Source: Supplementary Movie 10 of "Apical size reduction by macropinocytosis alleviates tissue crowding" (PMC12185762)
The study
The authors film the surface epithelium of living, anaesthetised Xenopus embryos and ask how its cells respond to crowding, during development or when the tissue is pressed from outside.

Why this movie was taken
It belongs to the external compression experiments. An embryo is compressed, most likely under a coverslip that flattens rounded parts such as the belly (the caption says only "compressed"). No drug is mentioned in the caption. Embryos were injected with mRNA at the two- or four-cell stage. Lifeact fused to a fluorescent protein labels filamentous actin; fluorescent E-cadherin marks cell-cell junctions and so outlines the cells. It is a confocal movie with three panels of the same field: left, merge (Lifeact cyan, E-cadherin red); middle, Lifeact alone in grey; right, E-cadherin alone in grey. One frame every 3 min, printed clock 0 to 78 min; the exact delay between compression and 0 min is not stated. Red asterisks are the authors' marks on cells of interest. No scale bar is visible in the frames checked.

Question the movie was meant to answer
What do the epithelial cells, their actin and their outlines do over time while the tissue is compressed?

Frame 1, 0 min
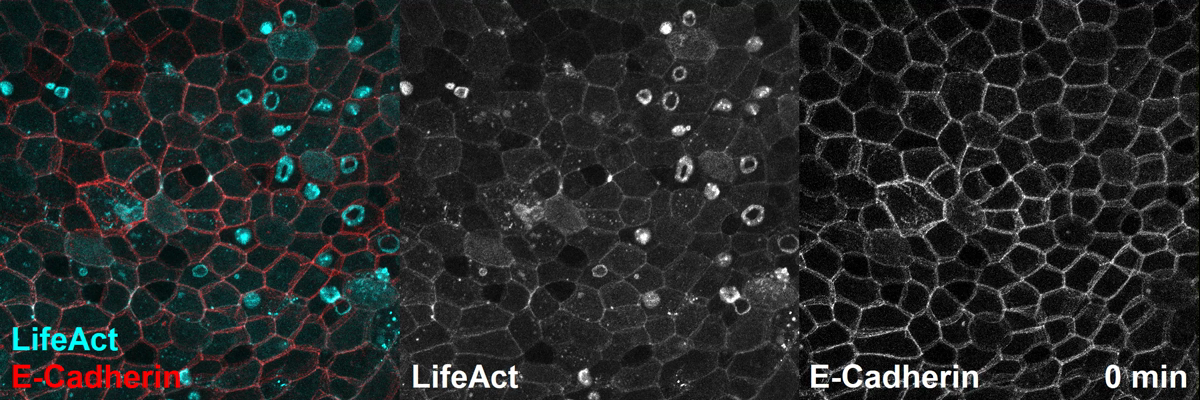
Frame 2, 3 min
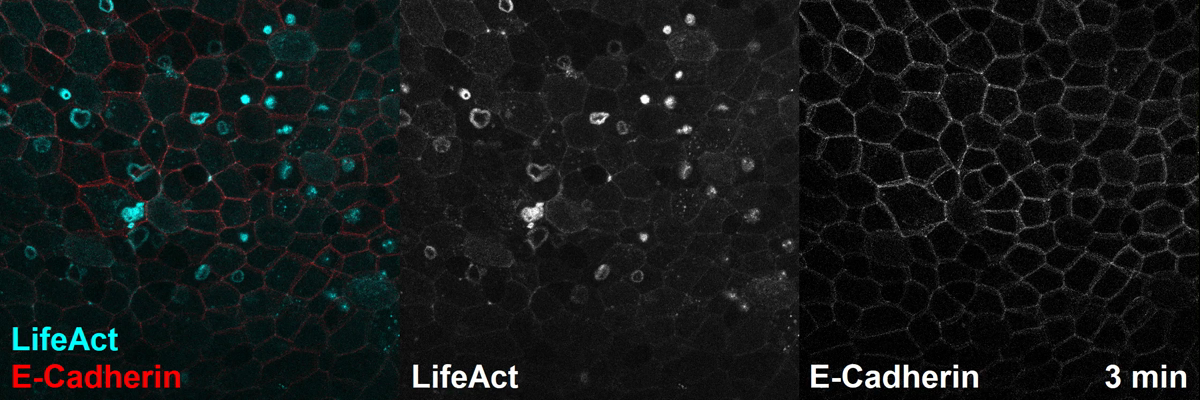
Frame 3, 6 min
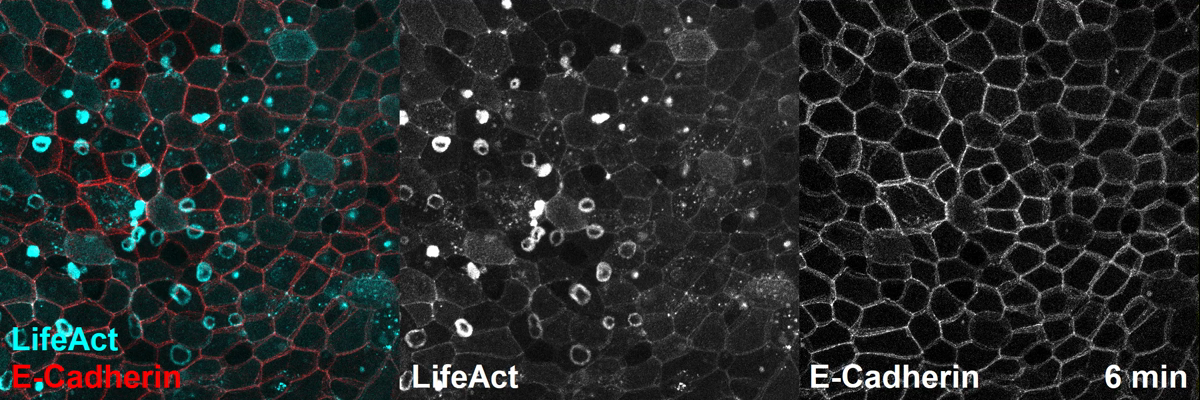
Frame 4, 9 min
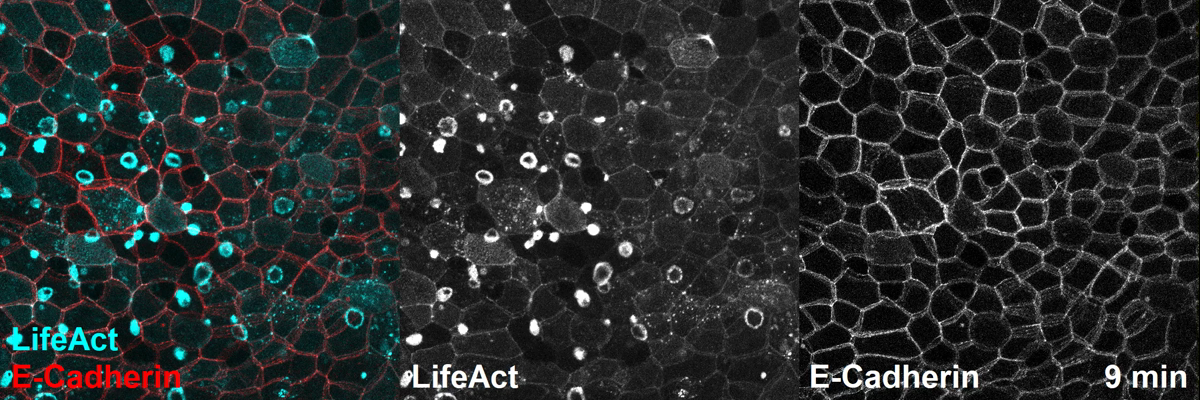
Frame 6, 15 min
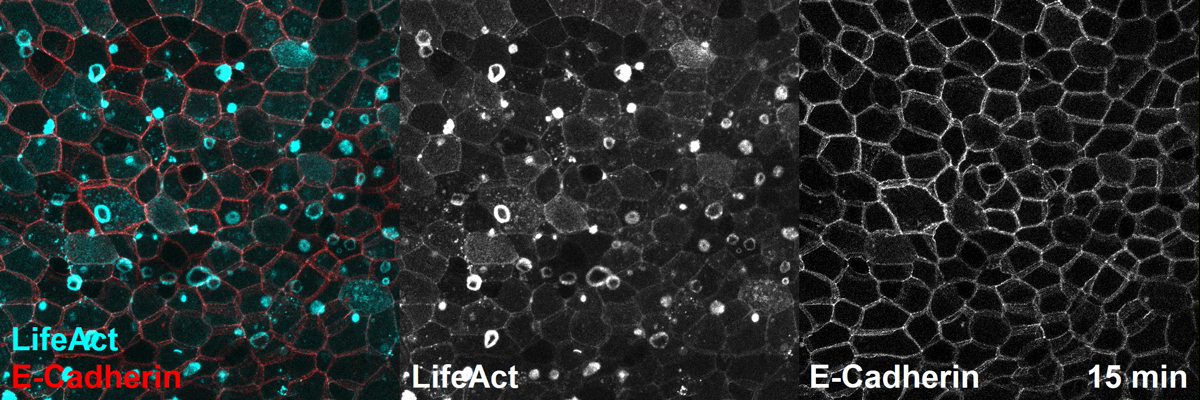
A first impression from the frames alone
Ring activity moves across the sheet and returns, recruiting fresh cells first. Rings are concentrated on one side at 0 min and around the centre and opposite side at 6-9 min, and are back on the first side by 15-21 min. The first cells to restart there had not held rings at 0-3 min. This pattern resembles an excitable or relayed tissue signal with a refractory period, which local crowding alone does not readily explain. A changing pressure field is an equally open cause.

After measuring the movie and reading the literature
Membrane-swallowing rings fade, then return locally
In one squeezed frog embryo, actin rings that skin cells use to swallow membrane were mostly on the right of the view, became mostly leftward by 6 to 9 minutes, and filled the right again by 15 to 24 minutes, in both previously active and new cells; why is unknown.

What cannot be tested comes first. Pressure, tension and calcium were not recorded, and the return to the first side is seen in only 1 of 2 compressed movies. The cause therefore stays open.

When this frog skin is squeezed, its cells raise actin rings that close and swallow surface membrane. The first reader saw rings cross the field and come back, with rested cells joining first. The shift is real in a softened form; the rested-cell rule is not supported.

On the right, 19 of 107 outlined cells held large rings at 0 min, 8 at 9 min and 32 at 21 min. On the left, 4 of 95 held them at 0 min and 22 at 9 min. Quiet cells at 6 min keep sharp junctions and fading specks, as after a finished event. Moving whole cell histories to random positions does not reproduce this separation (p=0.0005 to 0.002), and dropping the dim frame at 3 min does not remove it. Ring starts alone give weaker support, down to p=0.066 in one version, and counting every small bright spot hides the dip. The left stays active while the right resumes. So activity spreads and the right fires again; nothing is seen to travel back.

The excitable-signal reading gains little. After the first frame there is no leftward front, and the later rightward trend is weak. Neighbours start together only slightly more than expected. Among right cells with early rings, 12 of 22 start again in frames 6 to 8, against 25 of 85 others; matched for cell size this is 12 against 9.8 expected, no preference. Quick repeats in one cell are rare, but a ring already present explains at least part of that. Wound-evoked actin waves in Xenopus embryos run far faster, though a slower signal is not excluded.

The ordinary account fits better: a coverslip on grease flattens the round belly, load may vary over the field and with time, and low tension favours rings. This is inference.

The paper reports the wave in time only. Its Fig 5b aligns counts on their peak, and Fig 5j shows our 9 min frame with few rings on the right, for another purpose. Supplementary Fig 3 does not plot spatial order. The other compressed movie is unevenly timed in one direction (y, p=0.0075; x, p=0.39) without a return. What is left as new is one local second bout in one embryo, a modest lead that needs repeats with logged pressure.

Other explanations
1. Excitable or relayed signal with refractory period, about 0.12. For: Xenopus embryos have wound-evoked multicellular calcium and F-actin waves, with a latent period for calcium (PMC10918254); timing is spatially organised. Against: those actin waves run at 12-27 um/s, far too fast for a shift over minutes (a slower signal is not excluded); no front after frame 1, weak neighbour synchrony, earlier cells not avoided. 
2. Mechanical relay: cells shrink about 10% and stretch neighbours, which delays them (paper), about 0.2. Against: neighbours were not seen to avoid each other (99 v 85.6); not separable from outside load. 
3. Two compressions, from mounting and a disturbance near 3 min: a form of the main explanation, resting on one coincidence. 
4. Focus, dimming or scaling, about 0.08. For: frame 2 is dim; dip weak at lowest threshold. Against: sharp junctions in quiet areas, effect survives removal of frame 2. 
5. Chance, or fixed regional cell differences, about 0.1. Against: p=0.0005-0.002 with cell time courses preserved. For: one embryo, regions chosen after looking, onsets weaker than occupancy.

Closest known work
PMC12185762 (source, opened) is nearest: same tissue, stimulus, rings, and a compression-evoked wave. Left as new: the uneven timing within one field and one local second bout, in one movie. 
PMC10918254 (passages opened): wound-evoked multicellular calcium and F-actin waves in Xenopus; differs in stage, trigger, much higher speed and no ring-shaped uptake. 
PMC10916863 (passages opened): Hydra epithelial macropinocytosis inhibited by stretch and calcium influx, resuming on relaxation; same control, no travelling bouts in the passages read. 
PMC5481797 (search result only): ruffles as actin fronts inside a cell. 
PMC12395394 (search result only): theory of excitable tissue pulses from mechanical feedback.

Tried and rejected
A first detector ran out with no output; the next admitted junction puncta. Low thresholds weaken the right-side dip. Late counts rise partly because bright puncta gather at left and top, so no third bout is claimed. Tests for a front, neighbour synchrony and fresh-cell preference gave no support for a relay. The unadjusted excess of earlier cells among restarters (p=0.04; permissive score, frames 5-7, 19/42 v 12/65, p=0.004) is not kept, since size matching removes the strict version. The x-separation test failed in Movie 9 for active cells. A check stopped on an import error after its main results; rerun in a check. Outlines come from uncorrected watershed; many tests, no multiple-test correction. I withdraw my earlier use of the short-lag deficit as a positive control, because occupancy produces it.

